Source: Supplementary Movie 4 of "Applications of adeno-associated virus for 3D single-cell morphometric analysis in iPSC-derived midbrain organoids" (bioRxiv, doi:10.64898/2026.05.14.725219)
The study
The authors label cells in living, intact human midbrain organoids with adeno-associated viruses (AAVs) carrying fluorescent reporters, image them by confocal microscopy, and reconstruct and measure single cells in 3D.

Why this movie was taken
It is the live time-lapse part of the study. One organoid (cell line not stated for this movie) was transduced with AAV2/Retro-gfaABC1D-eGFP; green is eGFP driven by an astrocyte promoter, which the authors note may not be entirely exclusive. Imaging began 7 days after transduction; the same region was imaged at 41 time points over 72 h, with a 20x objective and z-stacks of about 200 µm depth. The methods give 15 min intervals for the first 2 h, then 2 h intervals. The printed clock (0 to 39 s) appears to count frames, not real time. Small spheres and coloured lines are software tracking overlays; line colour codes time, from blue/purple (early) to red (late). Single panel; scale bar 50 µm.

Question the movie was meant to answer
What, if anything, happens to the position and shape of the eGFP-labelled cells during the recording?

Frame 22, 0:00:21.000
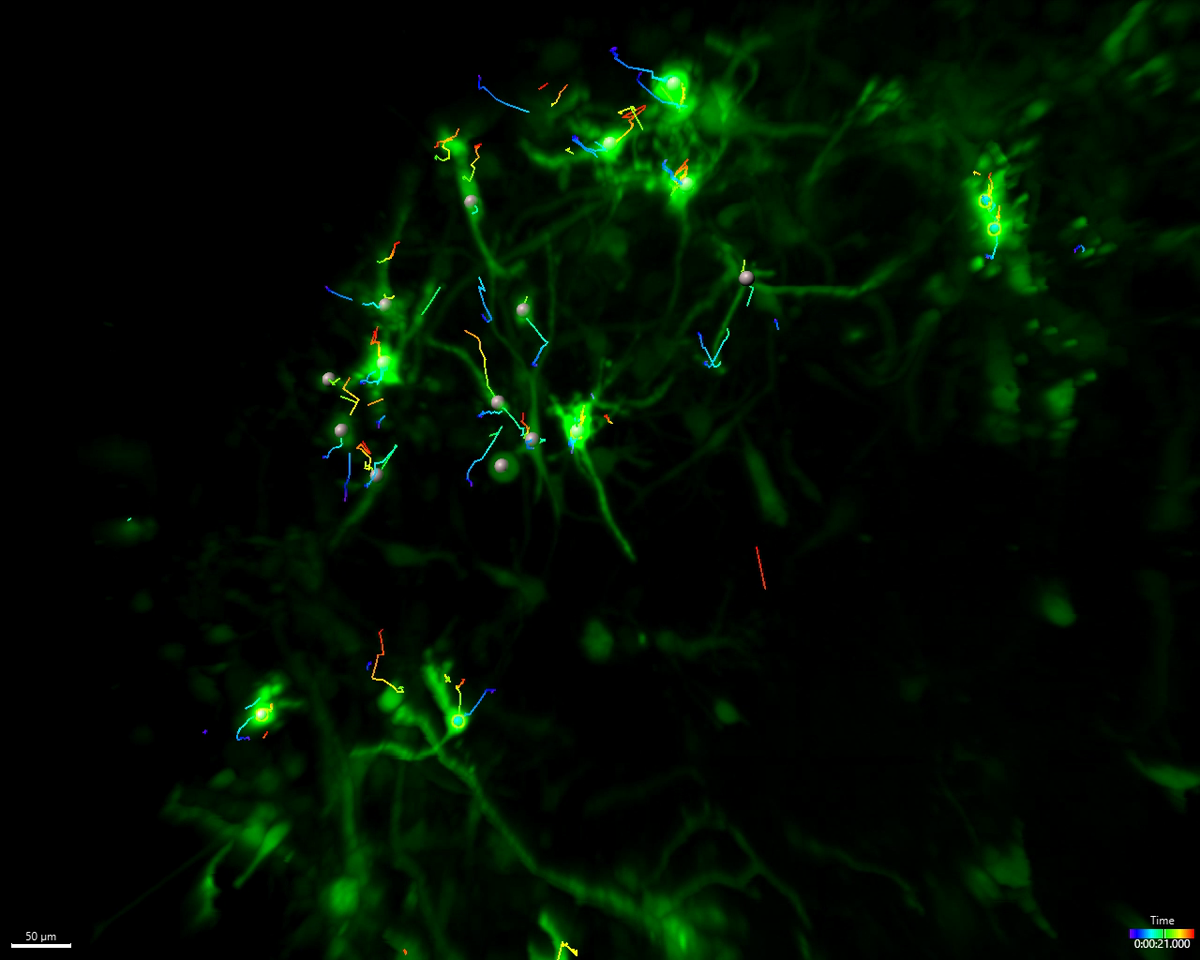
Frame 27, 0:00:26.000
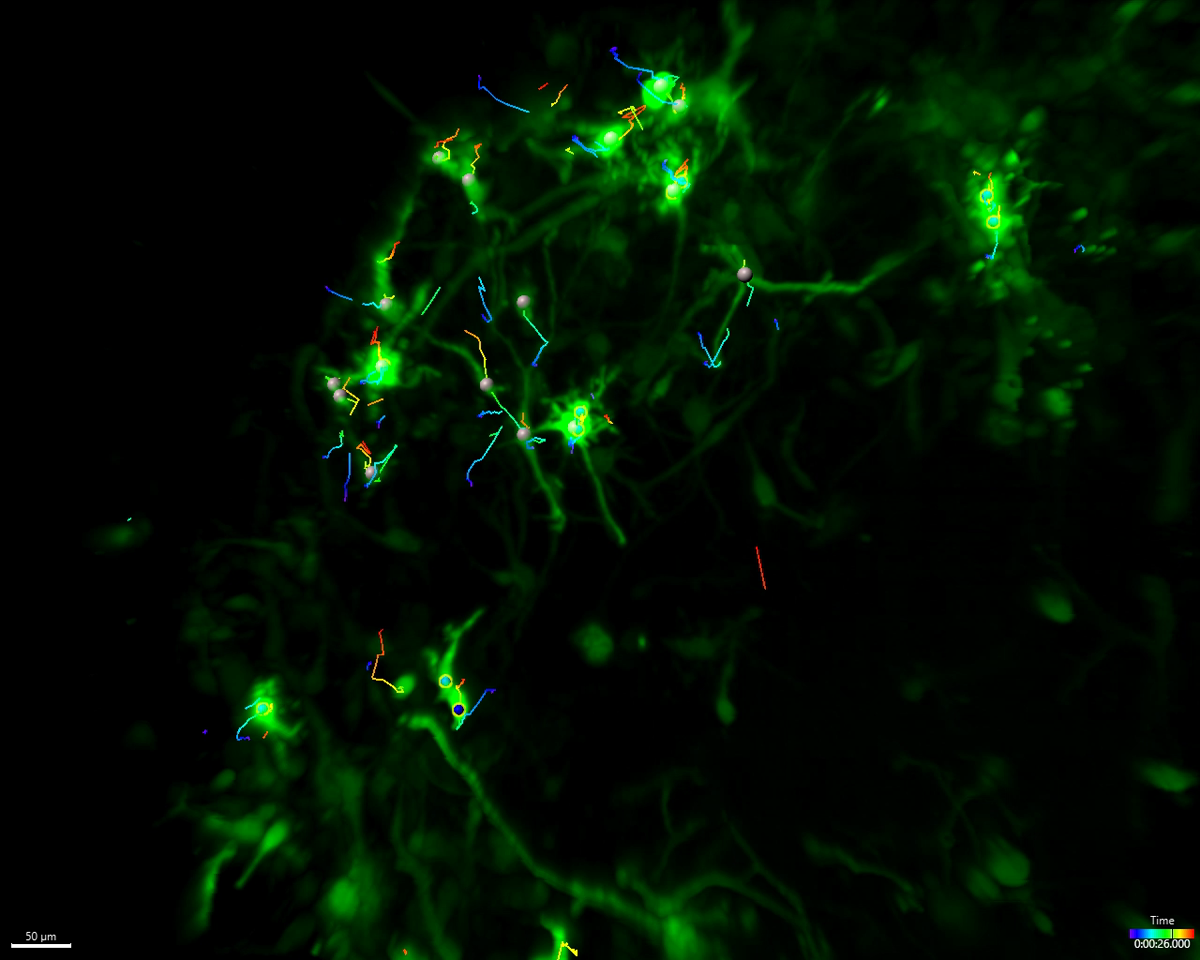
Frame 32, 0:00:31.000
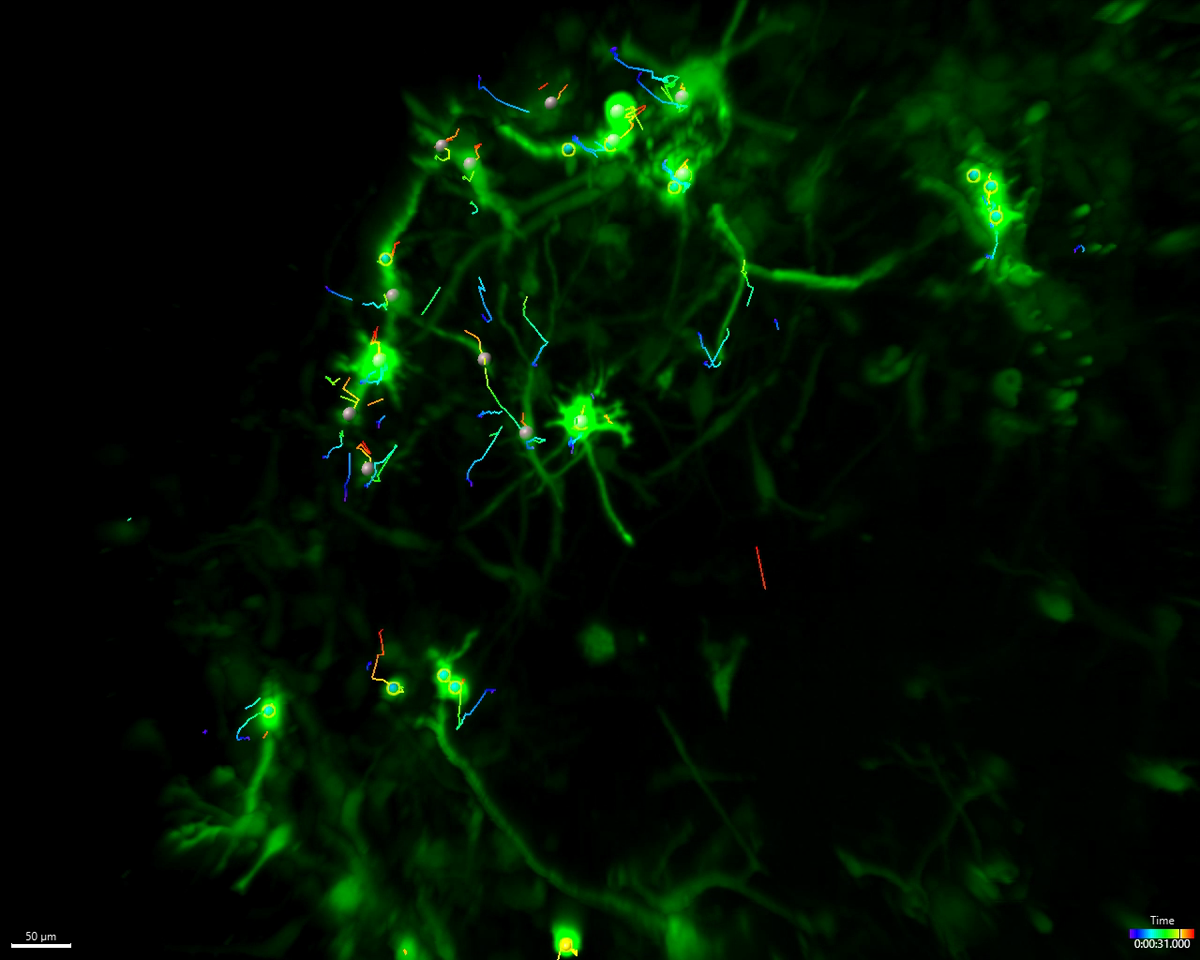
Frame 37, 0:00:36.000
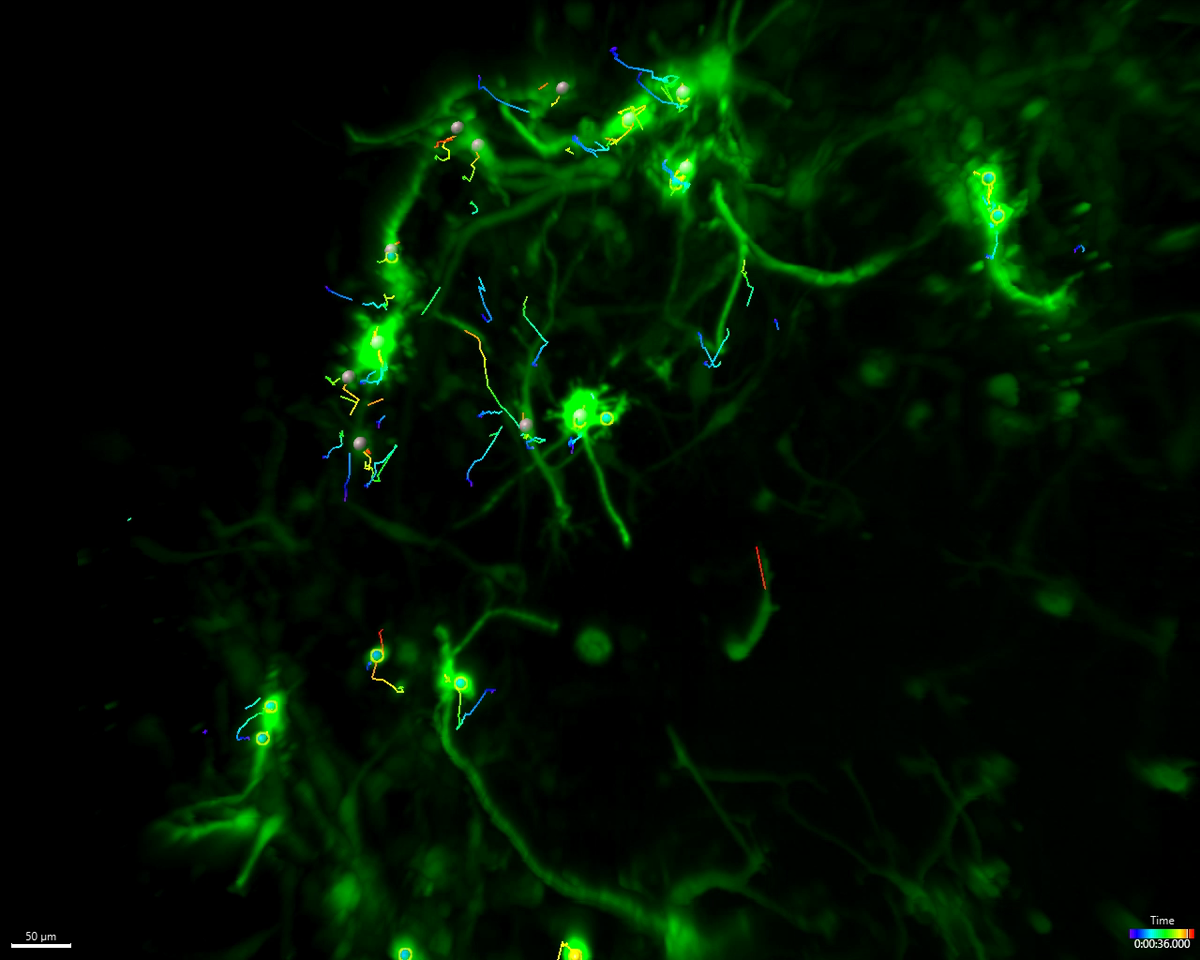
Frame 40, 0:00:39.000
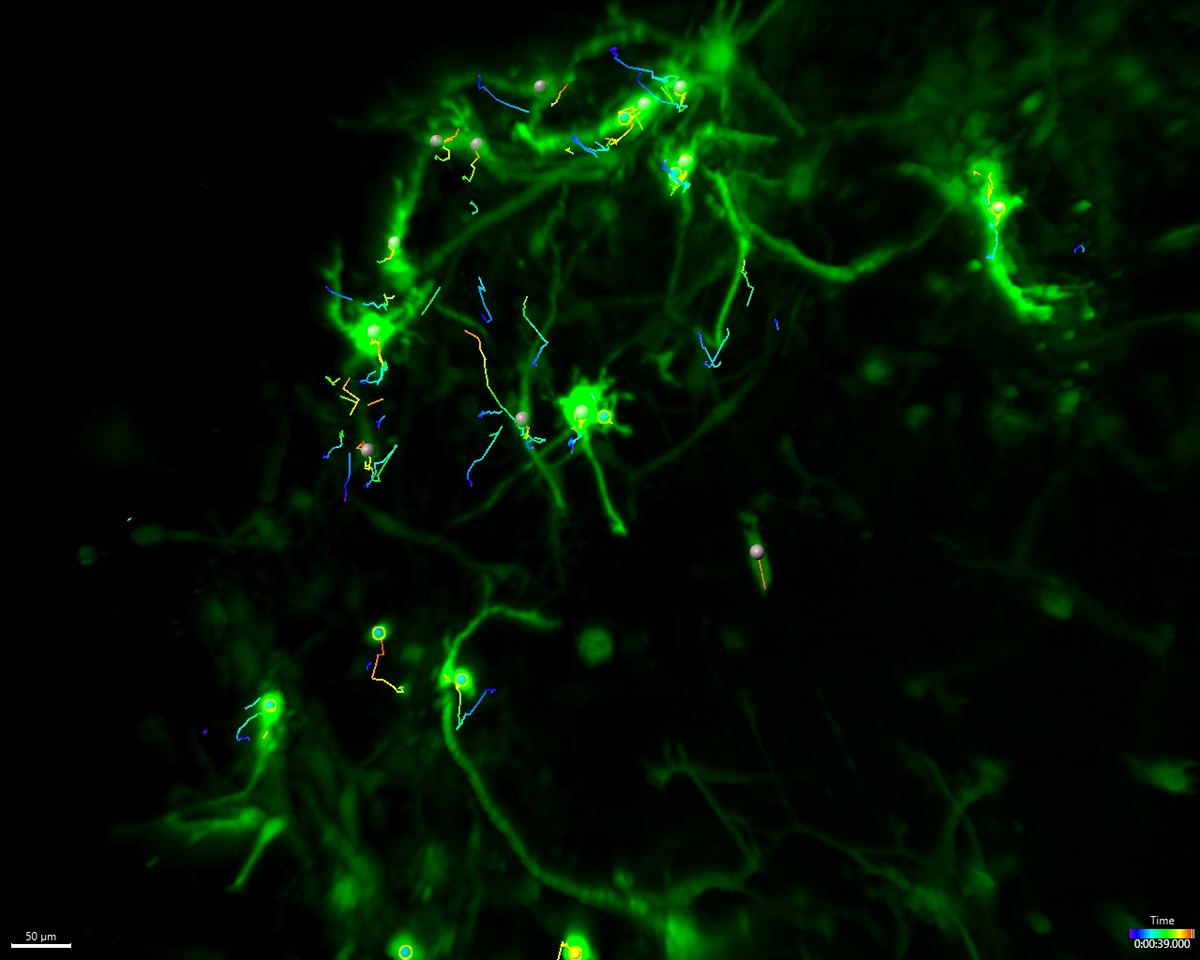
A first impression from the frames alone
Complete sequence from rounded cell to leading process, rod, and soma translocation. Seen: a rounded cell extends a process, becomes triangular, drops side arms, extends its leading process abruptly and forms a curved rod. The thick rear then empties as the body advances, while nearby deep tissue hardly moves. Known: soma translocation into a leading process occurs in migrating neurons and in outer radial glia just before division. Inference: an eGFP cell driven by a GFAP-type promoter doing this could be a glial progenitor, outer radial glia, or a neuronal precursor with leaky expression.

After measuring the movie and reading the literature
Labelled organoid cell extends a process, then jumps
In one living human midbrain organoid, one cell labelled by an astrocyte-type promoter sat nearly still for more than a day, pushed out a long process and then shifted about 38 µm along it within one two-hour interval; the paper already plots this same cell's movement as "Astrocyte 1" without describing how it moved.

What cannot be shown comes first: there is no nuclear marker, depth reading or identity stain, and the count is one cell in one organoid. An attempt to count similar jumps automatically failed, because it missed this cell's own step.

Within those limits, the sequence is largely there. From frame 13 to 25 the cell is compact, shifting 1 µm or less per frame. At frame 26 it sends a process upwards. It then creeps and lengthens, redirects its process at frames 33-35, and by frame 36 is a curved rod 79 µm long while its widest part hardly advances. Between frames 37 and 38, about two hours, its centroid moves 38 µm and its widest part about 45 µm. Drift is under 1 px per frame.

The 'emptying rear' needs correcting, probably. Before the outlines merge, a separate dim, branched cell was losing its arbor and sliding right. Its extrapolated position at frame 38 is x = 734.6; the dim remnant is at 735 with similar brightness, and the left edge of the signal moves smoothly through the overlap. The bright cell loses only about 10% of its signal. Against this, the dim cell cannot be separated in frames 33-37, the remnant stops after frame 38 instead of following the fit, and a faint thread links it to the bright rear at frame 38. I leave about 20% for a remnant of the cell itself.

A second candidate near (685,547) makes a long process at frames 14-16 and one 34 µm step at 16-17, then is lost against a bright process. Movie 6's cell grows a process without leaving, so the behaviour is not general.

The paper knows this cell. It is Astrocyte 1 of Fig. 7, with displacement peaking at 40 µm at index 38, and the subject of Movie 5. The text says only that astrocytes move and change shape. Supplementary Figures 1 and 2 do not show this time-lapse.

Body advance after process growth is seen; soma translocation in the strict sense, with the nucleus moving, is inferred. The mode is familiar: GFAP-promoter-labelled mouse astrocyte progenitors migrate with leading processes or by somal translocation, and human basal radial glia translocate before dividing, which is not seen here. A neuronal precursor with leaky expression remains possible. This is a single, mostly already displayed case. A nuclear marker, 10-minute sampling and staining afterwards would settle it.

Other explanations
1) The remnant is the cell's own emptied rear or old body (the first reader's wording), not the neighbour: FOR, thread at frame 38, remnant stops instead of following the fit, blob tracker lands on it; AGAINST, position, brightness and smooth left edge match the dim cell and the bright cell loses only about 10% of its signal. About 20%; the cell would still have moved forwards. 2) Two bright cells, one staying and fading while another enters (the stated refuter): would need the rear to lose most of its brightness in one interval while a continuous rod already joins it at frames 36-37. No depth data; about 5%. 3) Outer radial glia mitotic translocation: hours of preparation, several steps, no rounding or division by frame 40, about 4 h after the main step; not excluded because the movie ends. About 10%, as part of the glial progenitor share. 4) Drift or splice: excluded. 5) Engulfment of the neighbour: its arbor was already shrinking and a dim body remains; under 5%.

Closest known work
Nearest: the source preprint (opened), same cell, displacement and shape already shown; only the order of events and the overlap correction are added. Nearest other paper: PMC9630450 (passages opened): hGFAP-promoter-labelled mouse astrocyte progenitors migrate fast, with leading processes, and some by somal translocation seen live; same class of behaviour, but mouse cortex, with lineage tests and many cells. PMC11098750 (passages opened): human basal radial glia in fetal tissue and cerebral organoids translocate before division; no division here. PMC7467727 (passages opened): rapid nuclear movement along the oRG basal process before mitosis; cortical. PMC13368796 (passages opened): AAV-labelled cells tracked in human forebrain assembloids; no process morphology. PMC7490296 (abstract only): neurons repeat process extension then body translocation; same two steps. PMC9527291 (passages opened): GFAP minipromoter AAVs can be expressed in neurons depending on insert, though the plain reporter was glia-specific in retina. Left as new: one unlabelled-identity example in a midbrain organoid.

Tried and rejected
An automatic blob census, meant to count how many sparse-zone cells jump, failed its positive control: it missed this cell's known step and finished on the remnant. No population frequency is therefore claimed. Drift, splice and overlay contamination were checked; early brightness readings at frames 38-40 included the tracking sphere and are not used. Widest-part steps at frames 31 and 40 depend on shape and are not used. A fixed-window total that cut off the moving cell is not used. Fusion or engulfment from rising brightness was not accepted, since a nearby deep cell also brightens, from 33 to 95 across the movie. Tracking of the second candidate fails after frame 17 as it meets a bright process.

